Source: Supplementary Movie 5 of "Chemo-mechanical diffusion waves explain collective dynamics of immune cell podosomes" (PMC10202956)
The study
The authors combine a mathematical model with live imaging of human monocyte-derived dendritic cells to study podosomes, small actin-rich protrusions grouped in clusters. F-actin is labelled with LifeAct.

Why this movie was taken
It illustrates the motion analysis (STICS, spatiotemporal image correlation spectroscopy). The grey background is image intensity (bar about 30 to 500 AU), apparently Gaussian-blurred, as the methods describe for intensity-wave analysis. Arrows give local direction and magnitude of pattern motion; size and colour both scale with magnitude (white reference arrow 0.5 µm/min). Each map is calculated from five successive images (K = map number, F = images used) and the maps overlap. The clock runs from 0m20s to 33m0s, 10 s per map. Scale bar 1 µm. The empty border has no vectors. Unsure: the caption gives no details; whether this is a crop of a real cell or a simulated series, and any treatment, is not stated. The 10 s step differs from the 15 s in the methods.

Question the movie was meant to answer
Does the intensity pattern move, and if so in which directions, how fast, and how does this vary over space and time?

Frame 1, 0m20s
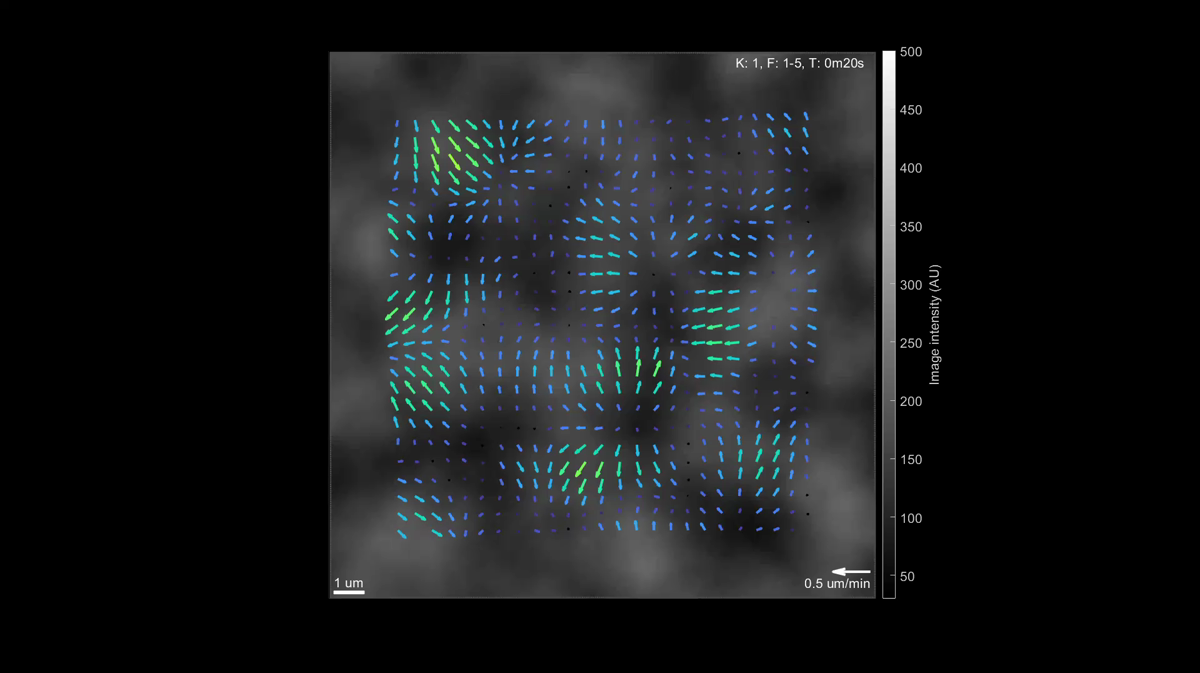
Podosomes are actin-rich protrusions with which a dendritic cell grips and probes its substrate. In real cells, each has a core of branched actin, and myosin IIA-crosslinked filaments link it to its neighbours (PMC6858452); core growth pushes down while the filaments pull, so core actin oscillates. If neighbours are coupled, their oscillations could spread through the cluster as waves. The system here is a model of such a cluster, not a cell: the intensity matches, image for image, a crop of the random-start simulation in Supplementary Movie 3. Brightness is therefore the modelled core state, probably height or actin (no unit is shown). The field is continuous, with no single podosomes to drift and no filaments to flow, so the arrows report only how the pattern shifts.

At the start, the pattern is already moving, but as local domains without a shared direction. Neighbouring arrows agree over roughly 2 µm, then turn or fade to nearly nothing; the fastest reach about 0.3 µm/min. Around some dim regions, arrows point outward on several sides, as expected if the core signal is falling there. Elsewhere, streams meet. One map cannot separate a travelling wave from neighbouring sites rising and falling out of step.

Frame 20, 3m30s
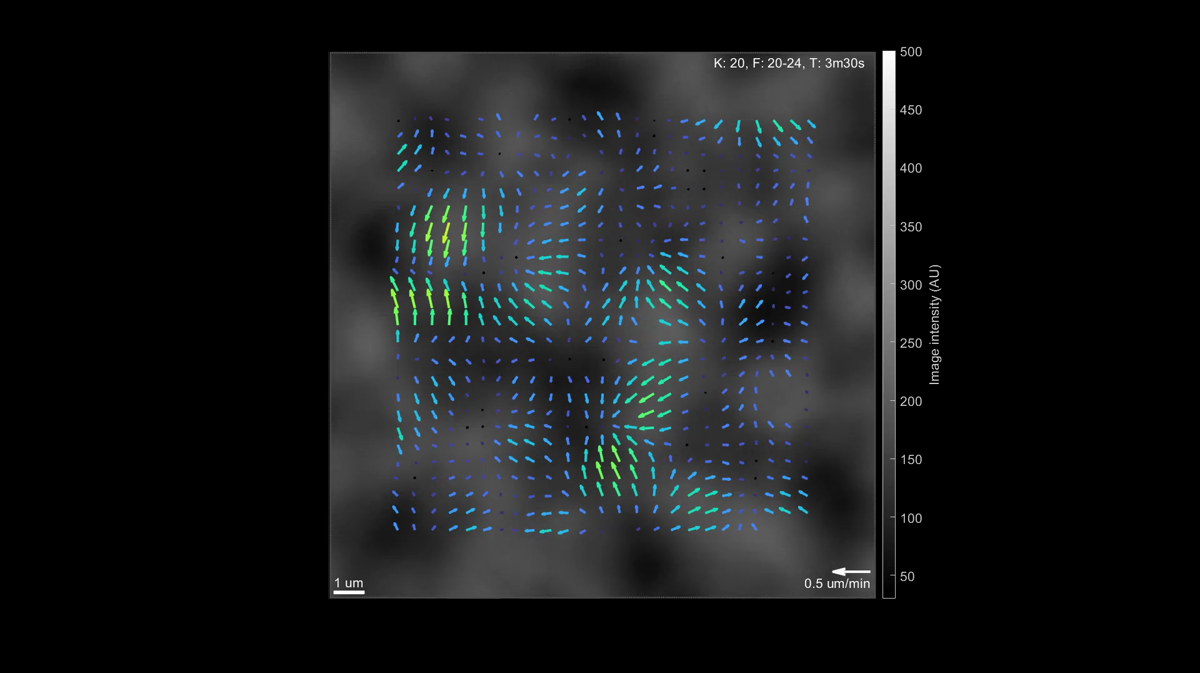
The modelled cluster is oscillating locally: low-signal zones open and refill within about three and a half minutes, and the whole mosaic is now close to the negative of the one at 0m20s (correlation about -0.9). Toward the right, a brighter patch gives way to a hole by about 2m30s. Arrows diverge most strongly at 0m50s to 1m20s while it opens, then weaken, which supports reading divergence as falling core signal. Near the left edge the reverse occurs: opposed streams build from 2m00s and converge where a dim zone had been, which brightens as the region just below it dims. The pair persists from 2m30s to 3m30s, in maps sharing no images, so it is not just overlap in the analysis.

Peak speed remains near 0.3 µm/min, and there is still no shared direction. Bright and dim have swapped almost everywhere without one front crossing the field, so the sites are cycling with different phases, probably coupled to their neighbours. Short-range waves between them remain possible.

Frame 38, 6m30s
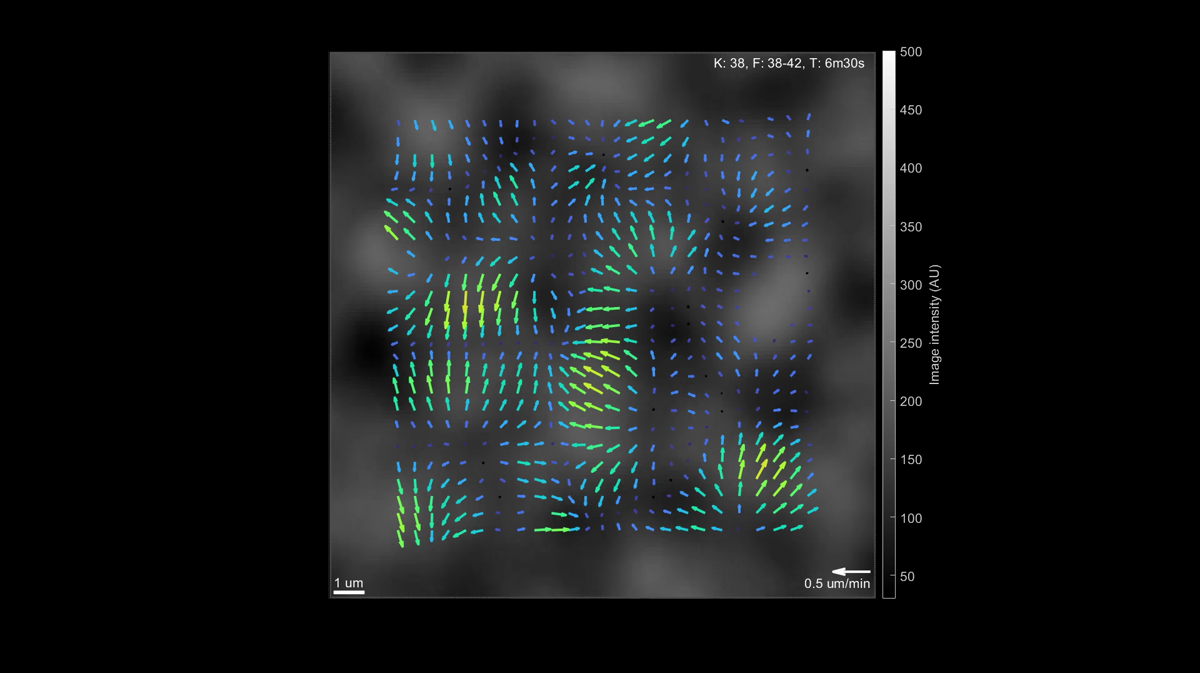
The modelled cluster reverses again: the mosaic is now nearly the negative of the one at 2m50s (correlation -0.95), so bright and dim sites are trading places across the whole field on a shared timescale. The hole toward the right refills: arrows point into it from about 4m00s to 5m00s, it is bright by 6m00s, and the patch just below has dimmed. Brightness relocated nearly 3 µm there in about three minutes, faster than the mapped 0.2–0.3 µm/min, as happens when neighbouring sites rise and fall in sequence rather than material moving.

The streams meeting below centre at 3m30s are followed by a bright patch there, which then fades as leftward motion develops over and above it and a hole opens to its right. Arrows weaken across the field around 5m00s, when contrast peaks, then average speed nearly doubles by 6m30s as contrast bottoms out: sites change slowest at their extremes and fastest midway. The left-hand converging pair dissolves, and a new one forms about 2.5 µm lower, probably the next site of gain.

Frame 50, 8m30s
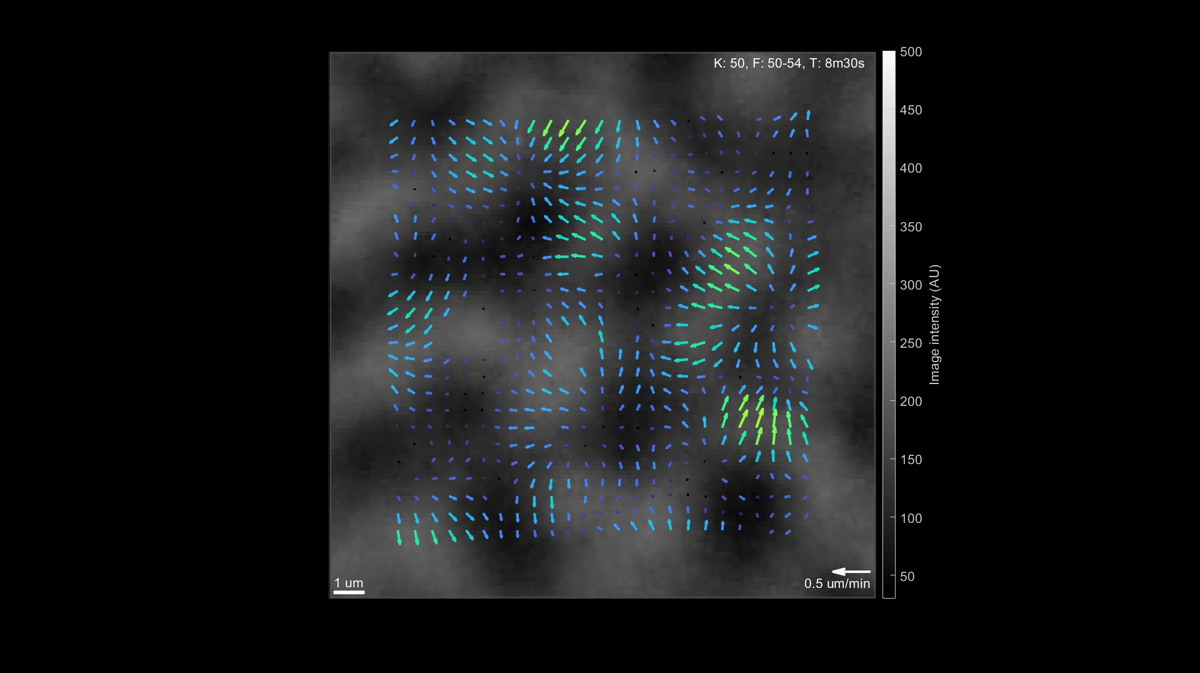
The modelled cluster has gone round once: the mosaic resembles that of about 1m10s (correlation 0.85) and is nearly the negative of the one at 4m50s, so its sites share a cycle of roughly seven minutes. Within it, divergence and convergence are early signs of loss and gain. At 6m30s, opposed streams met on the left and a leftward stream ran just below centre; by about 7m30s to 8m00s, brighter patches occupied both meeting places. Above them, streams pointing apart at 6m30s are followed by a dark band that is clear by 8m10s. Arrows then weaken over most of the field as contrast peaks, as expected when sites are near their extremes.

The right-hand area that refilled by 6m00s is losing signal again: arrows fan out from it from about 7m50s, and it is still dimming at 8m30s. The hole just below is filling while another opens lower still. The stream between them stays near 0.3 µm/min and shifts nearly 2 µm in two minutes, so here the cycle's phase seems to travel, as in a short-range wave.

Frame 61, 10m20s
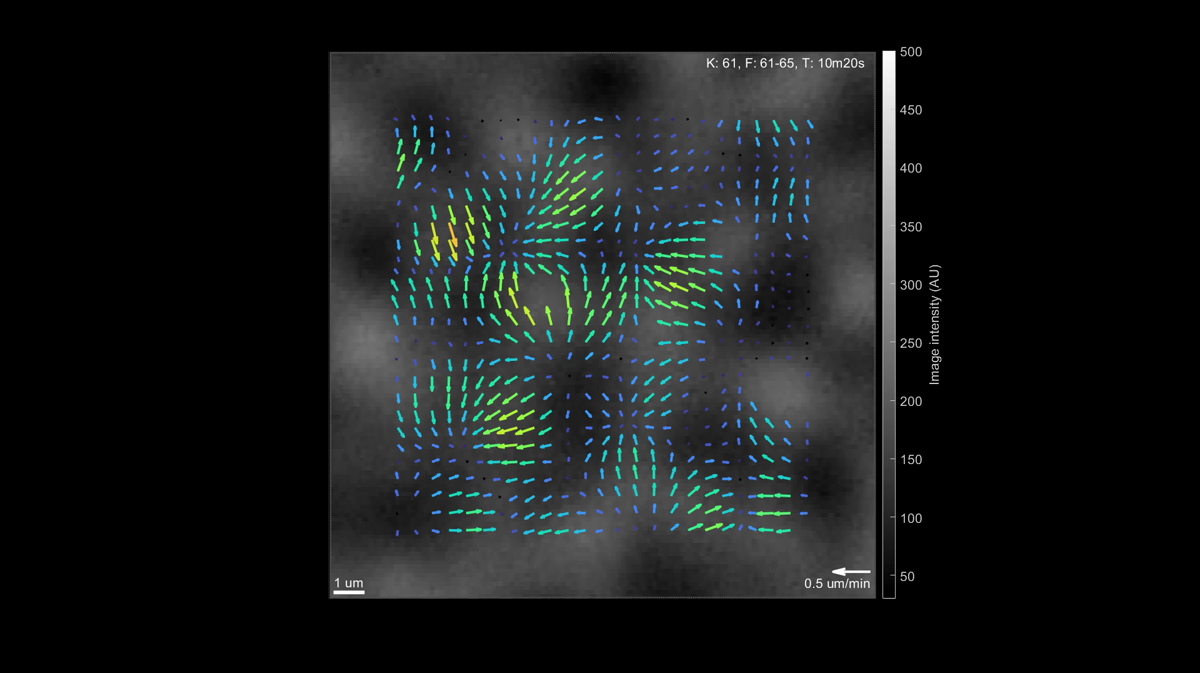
The modelled cluster enters its fast phase again. Motion strengthens across the whole field, peaking near 0.35 µm/min, while contrast is lowest, as at 3m30s and 6m50s; these bursts come about every three and a half minutes, when most sites pass midway between high and low. Each domain still points its own way. The patch just below centre dims and a hole opens by 10m20s, with arrows parting upward and down to the left. Brightness reappears about 2 µm above it by 9m40s, roughly 1 µm/min against the mapped 0.3. Since nothing can drift in this simulated field, that is neighbouring sites peaking in turn, so the arrows understate how fast the phase passes on. The missing arrows inside the new patch probably mark failed fits, not stillness.

Streams from above, below and the right now converge on the former dark band, which is starting to brighten. On the right, the stream's leading end brightens by 9m10s, then fades as motion moves nearly 2 µm leftward. The hole below it has filled. These ordered handovers suit coupled neighbours.

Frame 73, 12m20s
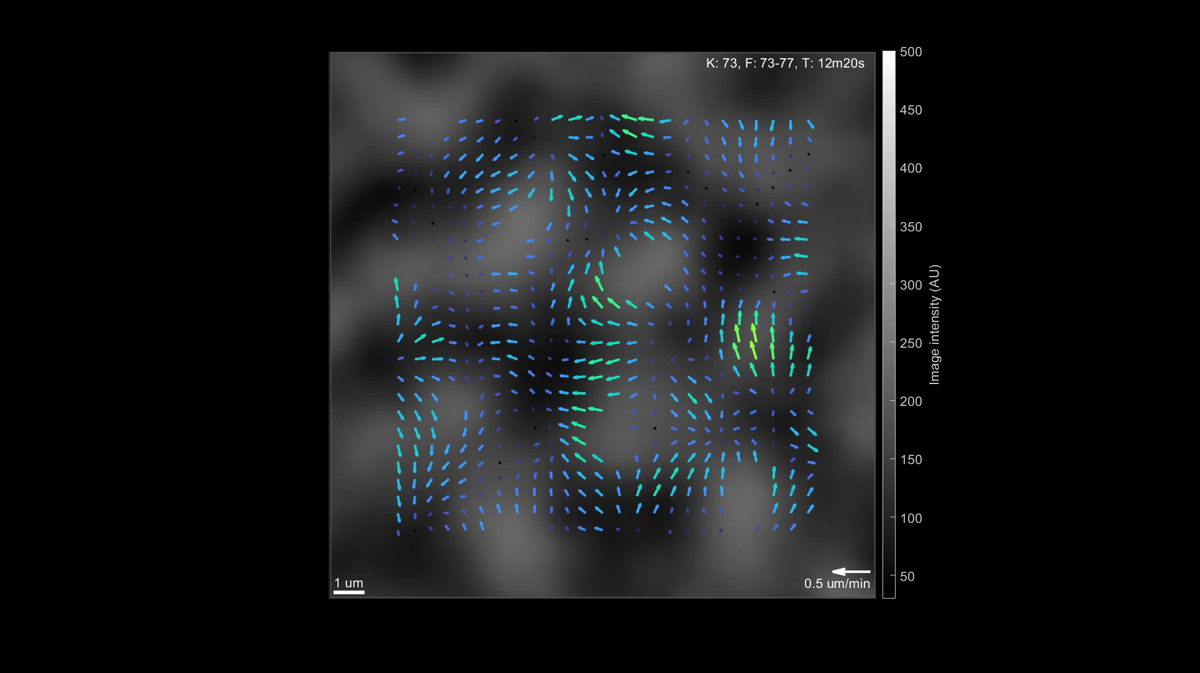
The fast phase is over across the field, leaving a coarse mosaic of high and low core signal at a contrast peak. The dark band where streams converged at 10m20s has filled, and arrows around it have fallen from about 0.35 to mostly below 0.2 µm/min. Such slowing is expected when most sites are near the top or bottom of their oscillation; similar lulls fell at 5m00s and 8m40s. The mosaic is close to that of 5m00s, one cycle earlier (correlation 0.88), but more contrasted on an unchanged scale, so the oscillation itself is growing. The fine grain flickers on its own faster rhythm and returns weaker each time: the model damps fine noise while amplifying the coarse pattern.

Below centre, an upward stream peaks around 11m00s to 11m20s. A bright patch forms ahead of it and a hole opens behind; by 12m20s arrows leave both flanks of this patch, perhaps its next loss. Lower right, opposed streams are likewise replaced by a bright patch. On the right, one area dims while brightness appears to its left, and a fresh stream of about 0.3 µm/min heads toward this new hole.

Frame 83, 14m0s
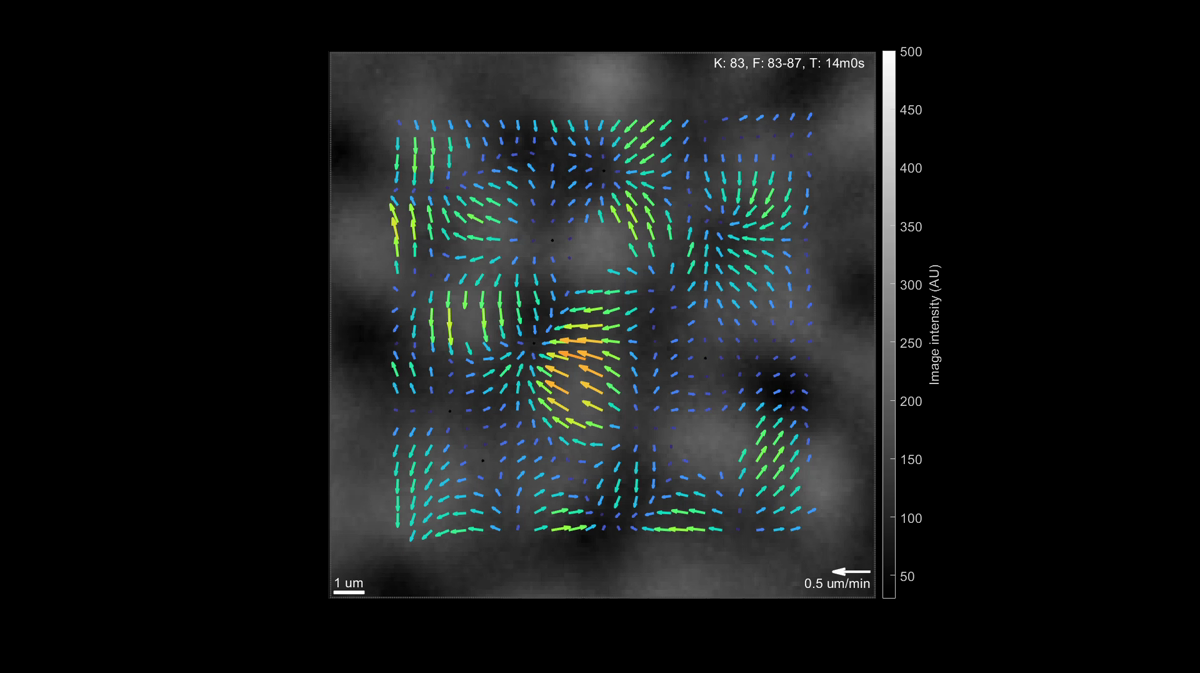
The modelled cluster returns to its fast phase on schedule, with one local stream dominating as contrast falls to another minimum. The leftward stream off the patch below centre grows steadily from about 0.25 to nearly 0.4 µm/min by 13m40s, the fastest so far, and barely slows by 14m00s. The patch's original site dims while brightness builds about 1.5 µm to its left and another patch brightens to its lower right, bearing out the loss suggested by arrows leaving both flanks. The steady advance along the arrows suits an oscillation whose phase is passing from site to site, a short-range wave.

Left of centre, a downward stream builds from 13m10s and meets this one over a shrinking low-signal zone, so gain there is likely next. The right-hand hole refills, with arrows entering from several sides, while the stream from below fades as a deep hole opens behind it. Arrows now approach that hole from below. Recovery fed from all sides shows sites rising on their own cycle rather than being supplied by one stream.

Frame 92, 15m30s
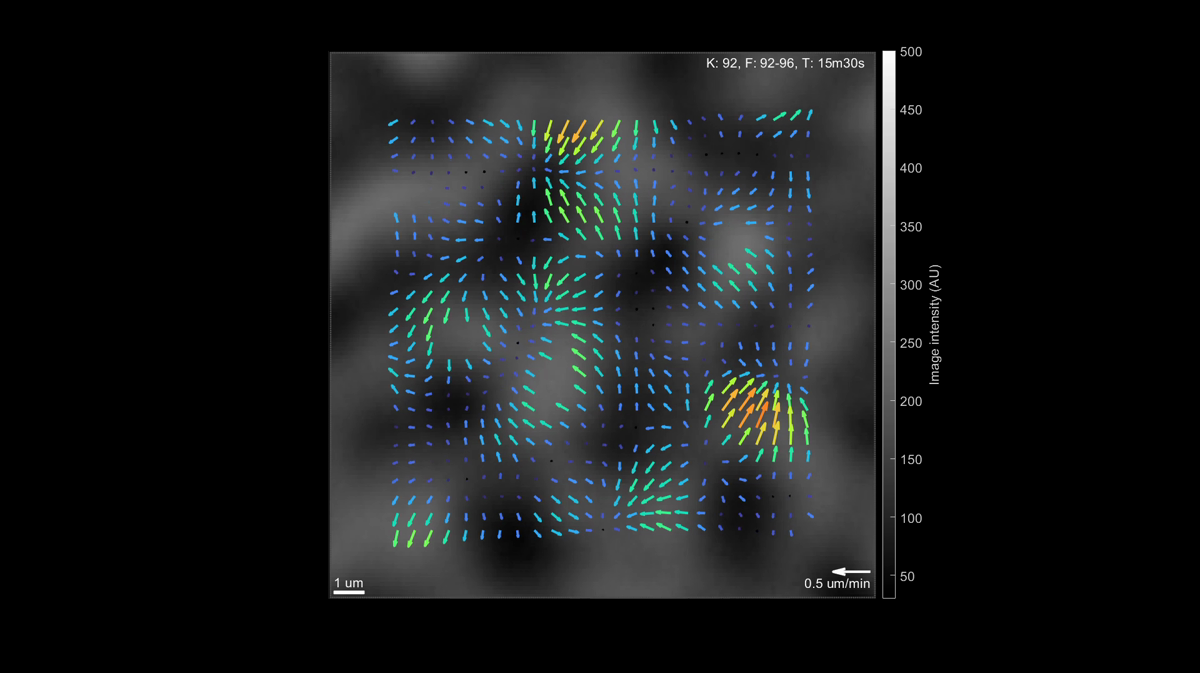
The main site of change in the modelled cluster has shifted while the field as a whole slows: the leftward stream below centre fades from nearly 0.4 to about 0.2 µm/min, while the upward stream at lower right rises from about 0.25 to nearly 0.4 by 15m20s. Below centre, the low-signal zone facing the old stream has filled, as expected. At lower right, the deep hole refills as a new one opens behind the advancing motion. That coupled gain and loss fits a short-range wave, or neighbours cycling in sequence, which in a continuous field is much the same thing.

Convergence again precedes gain: where arrows met at upper right and the left edge, bright areas form and motion slows. In the upper centre, streams part across a low area whose darkest part shifts about 2 µm downward, opposite to the upward arrows, as if loss spreads behind the gain. The upward stream now meets a strengthening downward one above this hole, so gain there is probably next. The mosaic is again nearly the negative of the one 3m40s earlier.

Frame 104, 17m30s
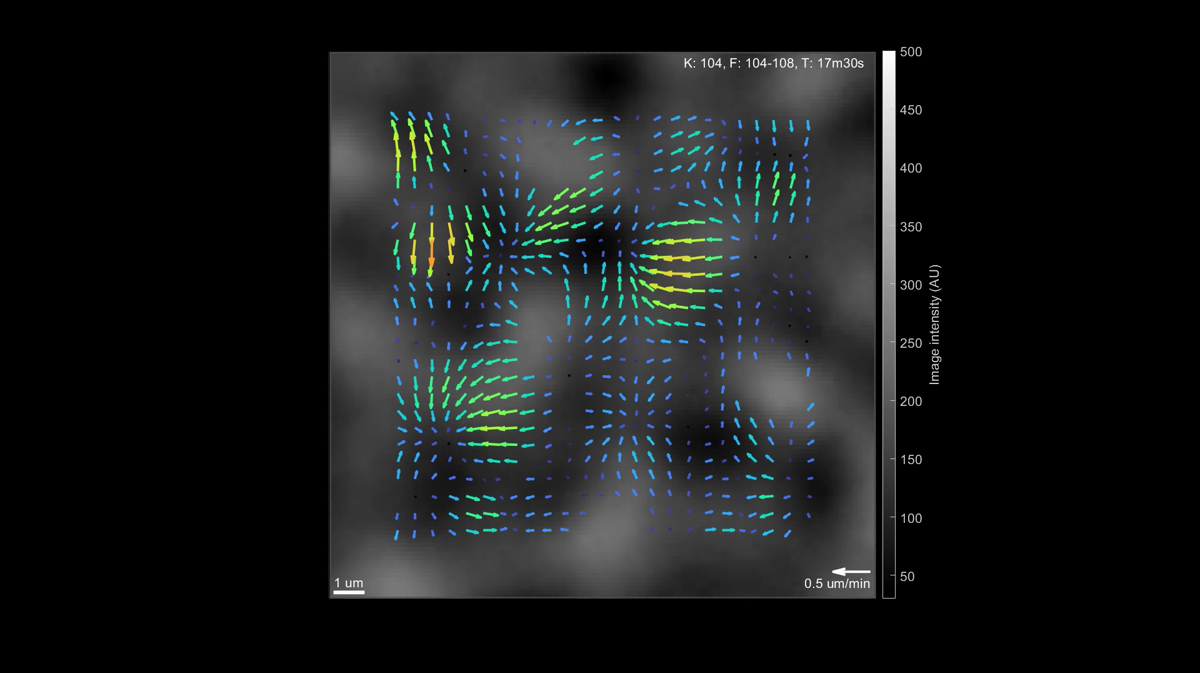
The modelled cluster hands its maxima to new sites, as each peak lasts only part of the roughly seven-minute cycle. The upper-right patch is bright by 15m50s, but a leftward stream off its flank grows from about 0.15 to 0.35 µm/min by 17m30s as the patch fades and the neighbouring hole starts refilling. The elongated patch left of centre peaks around 16m30s, then thins as leftward motion builds over its lower half. Outward motion precedes obvious dimming, although the five-image window may exaggerate that lead.

Gain again follows convergence: bright patches replace the meeting streams at upper centre, as predicted, and at bottom centre and lower right. The two fast streams of 15m30s have died away there, while a hole deepens behind the lower-right patch. At upper left, arrows part increasingly, reaching nearly 0.4 µm/min, as a bright area dims.

The low zone in the upper centre now lies between two former holes, entered from the right and below but left on its far side. Such relayed gain and loss suits coupled neighbours with staggered phases, not a flow across the cluster.

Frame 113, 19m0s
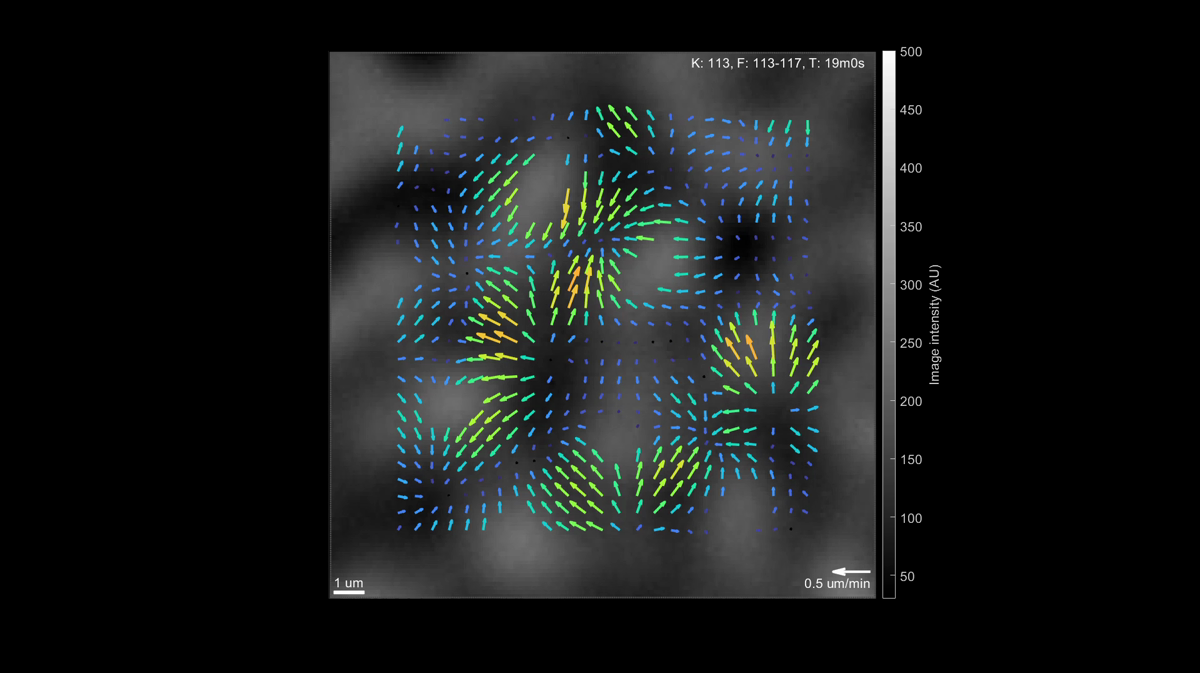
Change quickens across the modelled cluster as it reaches another fast phase, about four minutes after the last, with several sites losing signal while the areas ahead of them gain it. The upper-centre low zone is now closing from both sides: the upward stream below it rises from about 0.2 to 0.4 µm/min by 18m40s, and a downward stream strengthens to meet it. To its right, the leftward stream weakens as a bright patch takes its place, leaving a hole about 2.5 µm behind.

Left of centre, the elongated patch is replaced by a hole while the area to its left brightens, confirming the loss suggested at 17m30s. The bottom-centre patch also gives way, with arrows parting on either side. Upper left, the arrows collapse once the dark band has opened, as expected near the bottom of a cycle.

On the right, the bright patch moves upward toward the new hole while loss follows behind. Its motion builds from 18m00s to about 0.4 µm/min, which fits a short-range wave passing between coupled sites.

